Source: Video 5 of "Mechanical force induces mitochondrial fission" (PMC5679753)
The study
The authors ask how mitochondria in cultured cells cope with mechanical stimuli, using motile intracellular bacteria, pressure from an atomic force microscope tip, and growth on uneven surfaces. They also test the role of DRP1, a cytosolic GTPase that assembles around mitochondria and drives their fission.

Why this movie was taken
It is one of two movies following DRP1 in living infected cells. Human U2OS cells express matrix-targeted mtBFP (mitochondria, shown red), GFP-Lifeact (actin, green) and mCherry-DRP1 (white). They are infected with GFP-labelled Shigella flexneri, which moves by polymerising host actin, so bacteria and actin share the green channel. DRP1 is not depleted. Two panels show the same field: green is visible in the left panel and appears to be omitted from the right. The printed clock runs from 0 to 70 s, with about 14 distinct images. Scale bar 2 µm. Coloured arrowheads were added by the authors to mark a site of interest.

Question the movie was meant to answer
When a moving bacterium meets a mitochondrion, what happens to the DRP1 signal and to the mitochondrion at that place, if anything, and when?

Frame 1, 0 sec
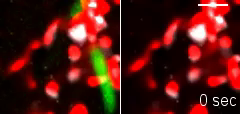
Mitochondria in this infected U2OS cell are tubes whose shape reflects a balance between fusion and fission. In fission, DRP1 is recruited from the cytosol to the outer membrane, assembles into rings or spirals, and constricts the tubule using GTP hydrolysis; from other work, ER and actin often narrow the site first. *Shigella* brings a local mechanical challenge: it polymerises host actin at one pole and is driven through the cytoplasm, pushing into organelles. The test is whether such an encounter deforms a mitochondrion, and whether DRP1 gathers there before it divides.

At the start, much of the network here is already in short rods and round bodies, so new divisions must be judged against existing fragmentation. The exception is a beaded chain with matrix-filled swellings joined by thin, dim bridges, which may be constricted but still continuous. DRP1 is already uneven: dense on the mitochondrial cluster, capping several fragments, and moderate along the chain's segment nearest that cluster. DRP1 presence alone therefore does not signal imminent fission.

A GFP-positive rod about 4.4 µm long overlaps a small mitochondrion; bacterium and dense actin tail cannot be told apart by label, so it may contain both, and one frame does not give its direction. A second GFP signal abuts the cluster near the chain's end. A very faint GFP trail runs back from it, within about 0.5 µm of the chain's DRP1-positive segment. This is probably a decaying actin tail, so another *Shigella* may just have passed here, and the DRP1 on that segment could partly reflect the earlier encounter.

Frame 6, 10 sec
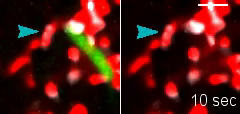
The *Shigella* rod is moving by actin-based propulsion toward the gap between the mitochondrial cluster and the beaded chain. Its leading end advances about 2.3 µm in 10 s (roughly 0.2 µm/s), within the range reported for *Shigella*, while faint GFP behind it is probably disassembling actin tail. The small mitochondrion it overlapped stays in one piece, so contact alone did not visibly divide it within this interval.

The leading end now abuts the cluster's DRP1-dense patch, which has shifted and flattened, as if pushed, though mitochondrial motion could do the same. DRP1 is also brighter on the cluster's flank beside the rod, through recruitment or movement of existing DRP1.

The arrowed chain segment has not yet been hit. Its upper end is blunter and shifted, and its DRP1 now looks patchier, possibly early assembly, but there is no clear net gain. Dim matrix signal still spans toward the cluster, so no division is evident. The second GFP signal beside the cluster has left its position.

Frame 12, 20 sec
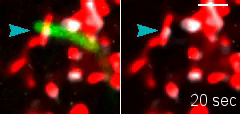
The *Shigella* has now run into the arrowed mitochondrion. Its front turned toward the chain and advanced another 2.1 µm or so (again about 0.2 µm/s), so the GFP-positive rod crosses the segment and protrudes beyond it. Pressing or passing over it at a different height cannot be distinguished in projection.

DRP1, previously spread along this segment, is now concentrated at the crossing, mostly on the side the bacterium came from, while the upper arm is nearly bare. The rest of the rod carries no matching mCherry signal, so GFP bleed-through is unlikely. The total DRP1 signal on the segment has not risen, so existing DRP1 has mainly been rearranged; balanced exchange with the cytosol would not show. A fragment away from the rod also gained DRP1, so contact is not the only cause of such changes.

The segment's upper arm is slimmer and extends about 0.5 µm farther, suggesting deformation, but matrix signal remains continuous through the crossing: no division there yet. The bridge toward the cluster has dimmed further but is still present, so it has thinned or moved slightly out of focus and has not visibly broken.

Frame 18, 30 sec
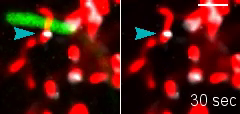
The arrowed mitochondrion has condensed its DRP1 into one compact, very bright focus, about 0.5 µm across, covering most of the tubule's width right beside the GFP-positive rod. Ten seconds ago the signal was a longer, paler streak. The segment's total DRP1 signal has stayed within about 15% of its earlier values, so the focus formed mainly by gathering DRP1 already on this mitochondrion. That resembles the merging of bound DRP1 units into larger oligomers reported in other U2OS cells (PMC4755738), and fits assembly toward a ring or spiral. It is not a field-wide brightening: the cluster's dense patch has faded.

The *Shigella* has advanced another 1.9 µm or so. The rod still crosses the upper arm, but the arm now lies nearly 3 µm behind its front, so the contact may be with the rear of the bacterium or with dense actin tail. The arm is longer and thinner with its tip bent in the direction of travel, as if pulled or pushed along. The focus lies at the rod's edge, where the arm meets the lower body, so DRP1 may be responding to strain or narrowing next to the contact. Matrix signal reaches both sides of the focus, giving no evidence of separation, though DRP1 hides the junction. Further down the chain, the link to the next bead has dimmed without obvious DRP1, perhaps from stretching.

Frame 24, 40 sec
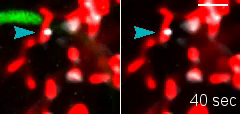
The *Shigella* has crossed the arrowed mitochondrion and is leaving, yet the DRP1 assembly it left behind persists. The rear of the GFP-positive rod has moved about 2.3 µm, the same 0.2 µm/s pace, and now sits just past the upper arm. Faint GFP back toward the cluster is probably residual actin tail. DRP1 therefore does not need continued overlap with the rod to stay there, consistent with a stable oligomer rather than protein briefly swept together. The total DRP1 signal on the segment is again almost unchanged.

The mitochondrion is still undivided: with the rod gone, matrix signal runs unbroken along one side of the focus, from upper arm to lower body. The focus sits mainly on the flank the bacterium came from. It may be an incomplete or tilted ring that has yet to constrict the tubule fully. In other U2OS cells only a minority of stable DRP1 foci went on to divide their mitochondrion during 10 min of imaging (PMC4755738), so a persistent focus alone does not predict the outcome here. The arm keeps its bent tip, so the deformation has not relaxed. The dimmer link farther down the chain remains, still without obvious DRP1.

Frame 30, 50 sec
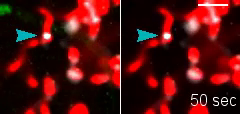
The DRP1 assembly now sits across the tubule at the junction between upper arm and lower body, instead of on one flank. The unbroken matrix strip that ran beside it at 40 s is reduced to a thin rim around the focus. This fits DRP1 closing around the tubule and beginning to constrict it, though a tubule rotating on its axis could look similar. The focus is about as bright but rounder, and lies roughly 0.25 µm farther down, leaving only a short matrix-filled stub below it.

No gap separates arm from stub, so division is still not shown; the bright DRP1 signal hides any narrow neck. The *Shigella* is another 2 µm or so away and nearly out of view, so this rearrangement proceeds without direct contact. The arm remains thin and bent.

Farther down the chain, the dim bridge carries more matrix signal, arguing that the earlier gap was a thinned, still continuous stretch, not a break.

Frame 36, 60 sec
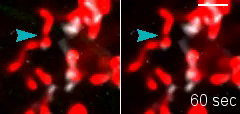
The arrowed mitochondrion has lost its bright DRP1 focus, and a narrow neck is exposed where the focus sat. About three quarters of the segment's DRP1 signal has gone, after being nearly constant since the start. The upper arm tapers to a dim matrix bridge about half its width, below which the stub has become a rounded bulb still in line with the rest of the chain. This fits DRP1 having constricted the tubule and then largely disassembled, as expected when GTP hydrolysis drives constriction and subunits return to the cytosol. The mitochondrion remains sharp, so loss of focus is a less likely explanation. The remaining weak DRP1 lies on the bulb's far side, not at the neck.

Dim matrix signal still spans the neck, so either the compartments remain connected or they have just separated by less than the microscope can resolve. The *Shigella* is out of view, so constriction became visible only after it left.

DRP1 also rearranges elsewhere. A faint DRP1 strand with little matrix signal now stretches from near the cluster to the neighbouring pair of mitochondria, and brighter matrix-poor DRP1 bodies lie below the pair and at the end of a nearby fragment. These may be thin tubules poor in matrix, or objects that moved between exposures; the strand is too weak to account for the lost focus. The neighbouring pair has a fuller matrix bridge despite abundant DRP1, so DRP1 presence does not guarantee division.

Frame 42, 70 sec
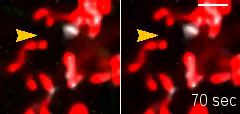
The arrowed mitochondrion has divided. The dim neck left after the DRP1 focus dispersed is gone, and about 1 µm of matrix-free cytoplasm separates the rounded lower bulb from the upper arm. The bulb has barely moved, while the arm's lower end has drawn back about 0.6 µm and the arm has folded into a short hook with a dimmer waist and a rounded end. That recoil suggests the neck was holding a tubule under tension, though motor-driven movement could add to it.

The order supports DRP1-driven fission after mechanical contact: *Shigella* crossed by 20 s, DRP1 was compact by 30 s and largely gone by 60 s, and the break became visible within the last 10 s, after the bacterium had left. About 40 s from compact focus to division is within the spread reported for other U2OS cells (76 ± 40 s, PMC4755738). Neither new end keeps obvious DRP1; even the bulb's weak cap has vanished. One encounter with DRP1 intact cannot prove that contact caused the division or that DRP1 was required.

The dim matrix strand that has linked the arm to the cluster throughout is now brighter, so the upper product probably stays tethered to the cluster, perhaps with matrix refilling the strand, though a focus change could also brighten it. The neighbouring DRP1-coated pair is now a continuous rod.

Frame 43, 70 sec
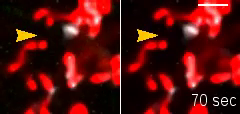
The system shows no further change: the clock still reads 70 sec and the mitochondria and DRP1 sit exactly as before, so this is the same time point held on screen, not evidence that the mitochondria have stabilised.

The state it holds is the end of the record. The upper arm and the rounded lower bulb are separated by matrix-free cytoplasm, with no obvious DRP1 on either new end. The separation is far wider than a neck hidden by limited resolution, which supports division, although a very thin membrane tether lacking detectable matrix signal cannot be excluded. Because the two ends are seen apart at only one time point, the movie cannot show whether they stay apart, fuse again or divide further. The bulb also meets its neighbouring segment at a narrow waist without obvious DRP1, so narrowing there need not mean another division.

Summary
Mitochondria balance fusion against fission, in which cytosolic DRP1 assembles on the outer membrane and constricts the tubule. Here, *Shigella*, propelled by host actin at about 0.2 µm/s, supplied a local mechanical challenge. At 0 s the network was already partly fragmented and DRP1 was unevenly distributed. The bacterium reached the DRP1-rich cluster by 10 s and crossed the arrowed mitochondrion by 20 s, when DRP1 gathered at the crossing and the upper arm slimmed. By 30 s DRP1 was one compact focus beside the GFP-positive rod, and the upper arm was stretched and bent. The segment's total DRP1 signal stayed nearly constant to 50 s, so the focus formed mainly by gathering DRP1 already there. It persisted at 40 s, after the rod had passed, and sat across the tubule at 50 s. By 60 s about three quarters of the signal had gone, exposing a narrow neck with dim matrix signal. By 70 s the neck had gone: about 1 µm separated the rounded bulb from the recoiled arm. This sequence fits assembly, constriction, disassembly and division, although the membrane itself was not labelled.

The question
When the bacterium met the mitochondrion, DRP1 concentrated at or beside the contact, and the mitochondrion divided there about 50 s after the crossing was first seen. The 20 s frame shows contact and early DRP1 gathering, 30–50 s the compact focus, 60 s the neck and 70 s the separation. The movie answers clearly what happened and in what order, to within 10 s. It answers only partly why: DRP1 was already on this segment, a faint actin trail suggests another bacterium had just passed beside it, DRP1 redistributed elsewhere without contact, and this is one encounter. The study's companion movies help: in another encounter a DRP1 focus again formed at a constriction and faded before the ends visibly parted, while in DRP1-knockout cells a tubule thinned by *Shigella* recovered its matrix signal without dividing. The small mitochondrion touched at 0 s stayed whole at 10 s, so contact does not always divide a mitochondrion promptly.

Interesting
1. Constriction became visible only after the bacterium left. Brief deformation may start a self-sustaining DRP1 assembly that draws on DRP1 already on the mitochondrion. The timing is clear but the cause is uncertain. Brief, controlled pokes with faster imaging and a GTPase-defective DRP1 could test this, and photobleaching the cytosolic DRP1 pool would show how much of the focus is local.

2. Two DRP1-bearing mitochondria beside the arrowed one, separate at 40 s, were thinly bridged at 50 s, more fully at 60 s, and looked like one rod at 70 s. They may have fused, so DRP1 may coexist with fusion. Confidence is low to moderate, because overlap could mimic joining. Photoactivating a matrix marker in one partner would show whether contents mix, and mitofusin depletion would test the mechanism.

3. The link between the arrowed segment and the next bead dimmed at 30–40 s, then regained matrix signal without obvious DRP1; the strand from the arm to the cluster also dimmed and brightened again without breaking. Narrowing alone may therefore be reversible, with DRP1 needed to commit a neck to division. Confidence is moderate that both recovered, low on mechanism, since focus changes could contribute. Volumetric imaging with an outer-membrane marker, comparing stretched necks with and without DRP1, would test it.

